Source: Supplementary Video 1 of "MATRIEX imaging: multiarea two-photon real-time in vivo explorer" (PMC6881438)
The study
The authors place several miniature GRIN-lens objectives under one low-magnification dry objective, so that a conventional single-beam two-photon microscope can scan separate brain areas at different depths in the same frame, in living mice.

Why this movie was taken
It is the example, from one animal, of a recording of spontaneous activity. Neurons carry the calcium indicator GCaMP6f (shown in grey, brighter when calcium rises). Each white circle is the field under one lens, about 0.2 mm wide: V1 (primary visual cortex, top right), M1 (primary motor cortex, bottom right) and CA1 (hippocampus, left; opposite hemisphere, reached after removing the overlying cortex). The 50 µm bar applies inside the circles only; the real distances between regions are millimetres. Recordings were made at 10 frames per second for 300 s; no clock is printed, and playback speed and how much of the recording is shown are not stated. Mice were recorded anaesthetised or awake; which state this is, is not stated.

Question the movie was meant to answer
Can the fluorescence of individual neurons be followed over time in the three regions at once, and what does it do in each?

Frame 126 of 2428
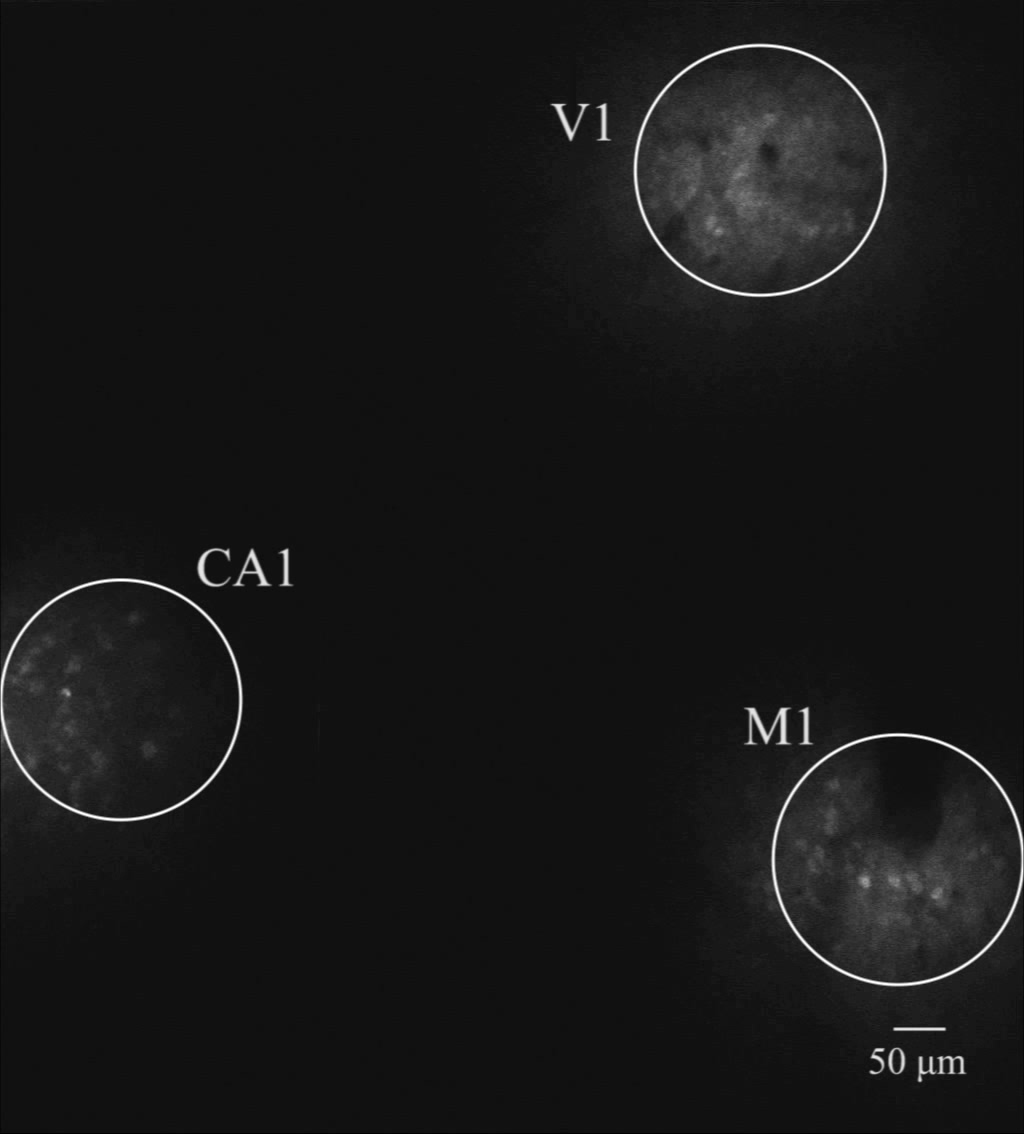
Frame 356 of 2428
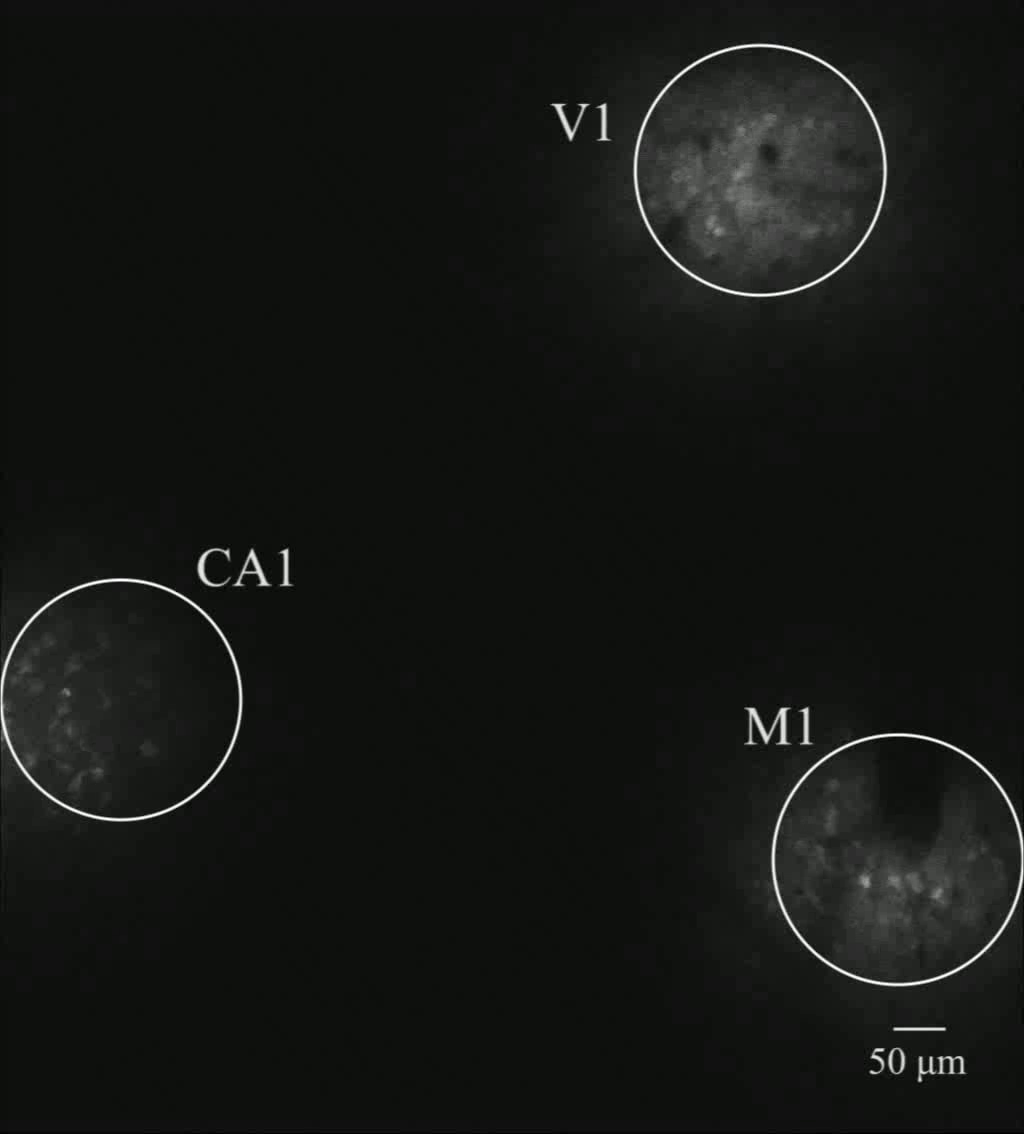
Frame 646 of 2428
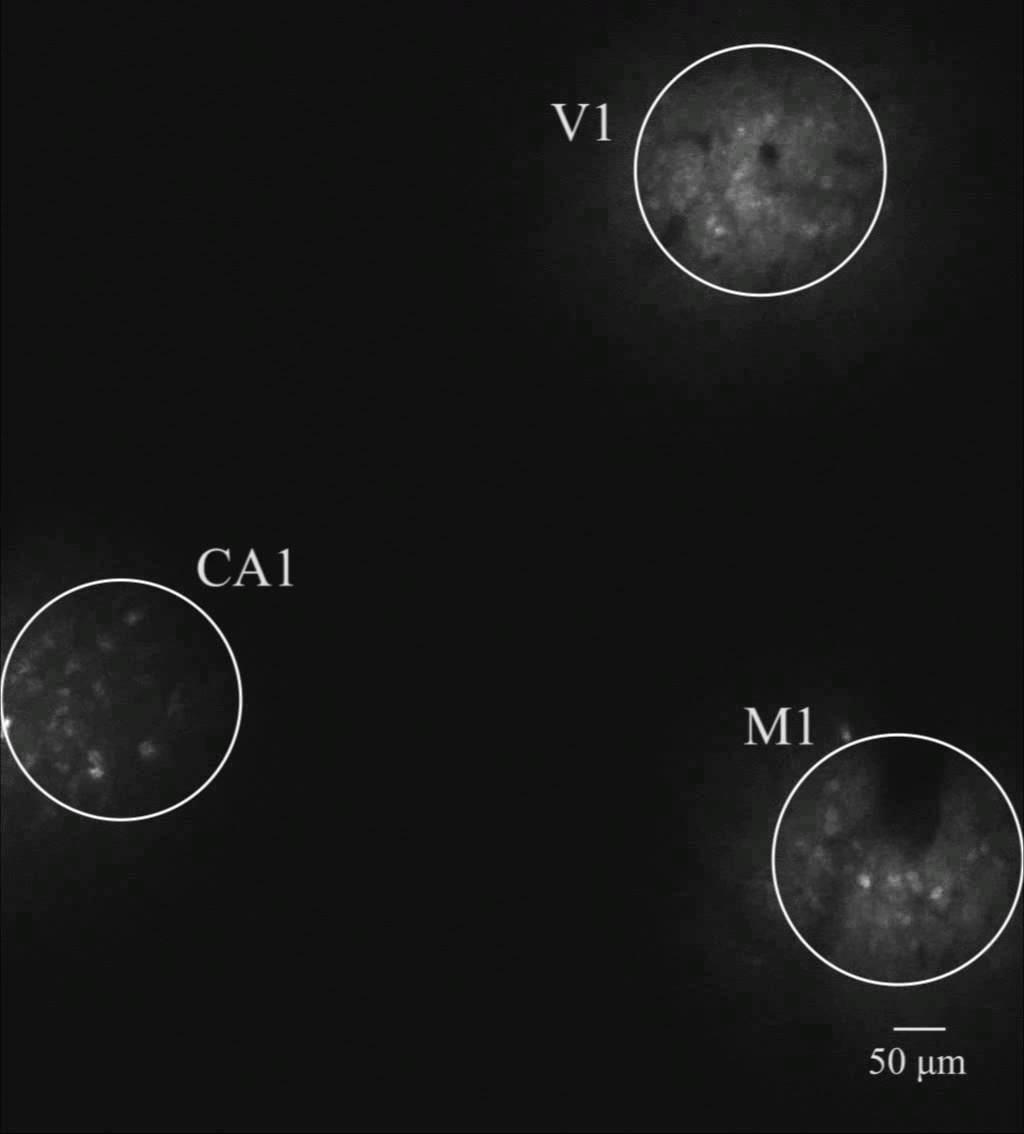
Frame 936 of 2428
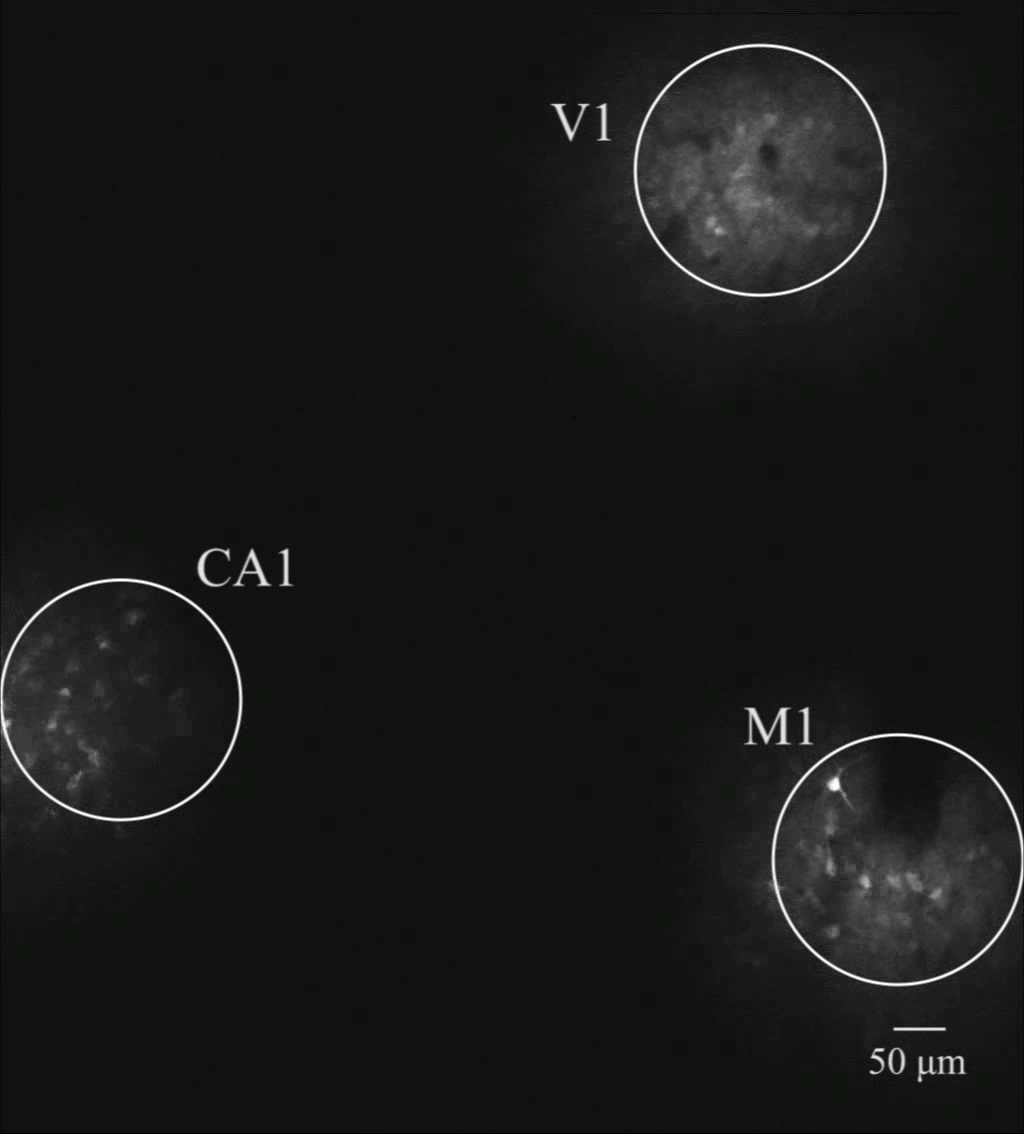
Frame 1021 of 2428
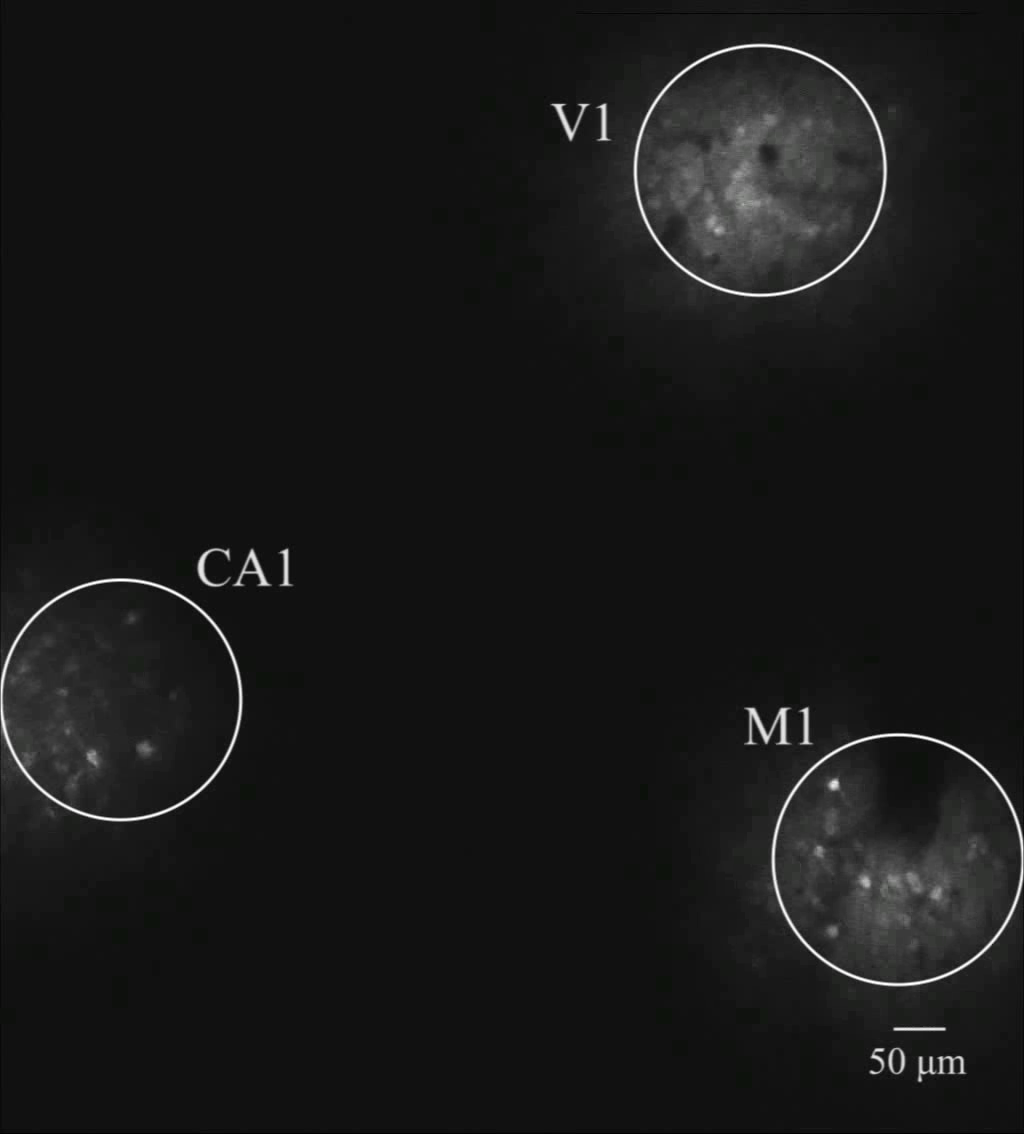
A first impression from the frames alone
The awake and anaesthetised segments show the same neural events, about 1,185 frames apart. Seen in frames: CA1, M1 and V1 patterns at 1021 return at 2206. The M1 flare with its process near 914-980 returns near 2097-2163, and the CA1 state at 1051 returns near 2231. The notes also report matching cell traces and image noise. Established knowledge: spontaneous firing in a living circuit would not reproduce the order, size and timing of unrelated events across three regions. Inference: one recording was placed under both labels, probably by an editing error. The movie then holds one independent sample, and its brain state is unknown. Any anaesthetised-awake comparison based on this file would be invalid, though this says nothing about the paper's other data.

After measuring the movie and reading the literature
Both halves of the video are one recording
The video's "awake" half replays its "anesthetized" half, down to the image noise, and six clearly readable cells fit the traces the paper plots as anesthetized, so the awake example seems to be missing from the video.

Two limits come first. The raw files and Suppl. Fig. 1 could not be opened, and the paper has one movie, so this is one file from one animal.

The video is presented as a mouse seen first anesthetized and then awake. Spontaneous firing never repeats itself cell for cell, so I asked whether the halves share only events or also things no brain controls.

They share both. At 1185 frames, 60 of 60 active spots chosen from the first half correlate with the second half above every misalignment tested for their region (medians 0.88 in V1, 0.94 in CA1, 0.92 in M1; highest null 0.54). The M1 flare is reproduced at r=0.998. The quietest third of the pixels, with slow signal and cell-sized structure removed, also matches: 0.16-0.18, against at most 0.015 at 290 other offsets. Within one half that residual is gone after 10 frames, so it is noise, not anatomy. CA1 image movements repeat (r=0.80, 0.92). V1 movements hardly do (0.14, 0.40), but they are near the measuring limit. The copies are not bit-identical; separate lossy encoding would explain that (inference).

The first reader was right about the observation and about one recording under both labels. "Brain state unknown" needs narrowing. Figure 4e plots 15 numbered cells of this animal in each state. Six of the 15, five in CA1 and M1 108, fit the plotted anesthetized traces in both halves (r=0.47-0.71, better than every time shift) and not the awake ones (-0.10 to 0.18). M1 108 shows it by eye: events at 0.61, 0.71 and 0.98 of the clip, as plotted.

The other nine are weaker. V1 18 fits anesthetized weakly. V1 11 and M1 77 do not reproduce their small plotted events. Four flat-plotted cells stay low, but V1 45 and M1 76 show peaks the plot lacks. V1 29 fits the awake trace weakly. Misplaced spots may explain the failures (untested). No cell clearly fits the awake plot, so I put the anesthetized identification at 0.95, resting mainly on CA1. V1 does not establish it.

What is seen is the repeat and the six-cell match. How it happened is not seen; a wrong clip during assembly is my inference.

The plotted awake traces differ from the anesthetized ones, so Fig. 4e does not compare one file with itself. The video fails as a view of the awake state. The pooled results in Fig. 4g-h, from 14 recordings, are untested here. No correction was found. The fault is of a known kind, simple duplication (PMC4941872). It matters to anyone reusing this file and says nothing new about brains.

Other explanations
1) Two real recordings with similar activity: <0.005. Quiet-pixel noise and CA1 motion could not repeat; the noise decorrelates within 10 frames inside one segment.
2) Replay of a neural sequence or a shared stimulus: <0.005. It could align cells but not noise or motion, and the recording is described as spontaneous.
3) Codec residue, fixed pattern or overlay: <0.005. A black card separates the segments, slow signal was removed, and 290 other offsets give about 0.
4) The copied recording is the one plotted as awake: about 0.02. For it: only V1 29's weak fit. Against it: six clear cells, and M1 76, whose four-plateau awake trace is absent (r -0.14, -0.15).
5) The copied recording is a third one, plotted nowhere: about 0.03. For it: V1 11, M1 77, V1 45 and M1 76 do not fit the anesthetized plot; wrong placement or spill is likelier, since six cells match in timing.
6) Fig. 4e also plots one recording twice: <0.01. Its two sides differ plainly in all three regions.
7) Deliberate relabelling: cannot be judged from pixels.

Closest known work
Nearest opened: PMC4941872, a survey of image duplication. Its Category I, identical panels said to represent different conditions, is the same kind of fault and is described as most likely to come from honest error. It differs in screening still figures. What is left as new: only this instance, in a video, and the identification of which recording was repeated.
PMC6881438 (opened): the source. It plots different traces for the two states and does not say that the video repeats one.
PMC12270688 (search opening only): a correction for images inadvertently duplicated across conditions.
PMC4338011 (search opening only): matched neurons across wakefulness and anesthesia in mouse V1; bears on the biology, not on the duplication.
No correction to this paper was found in the open collection; the publisher's site was not searchable.

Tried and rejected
The first pixel tests used circle centres about 70 px too low, so masks took in dark surround and overlay; same offset, but I rely on the corrected repeat. Whole-frame absolute difference was too blunt. Matching the other 9 plotted cells to the figure gave one weak match (V1 18), two failures (V1 11, M1 77), two cells more active than plotted (V1 45, M1 76), four about as flat as plotted, one of which (V1 29) fits the awake trace weakly; placement error, spill from neighbours and coarse sampling of brief events (every fifth frame) may explain these, but this is untested. Suppl. Fig. 1 could not be opened.

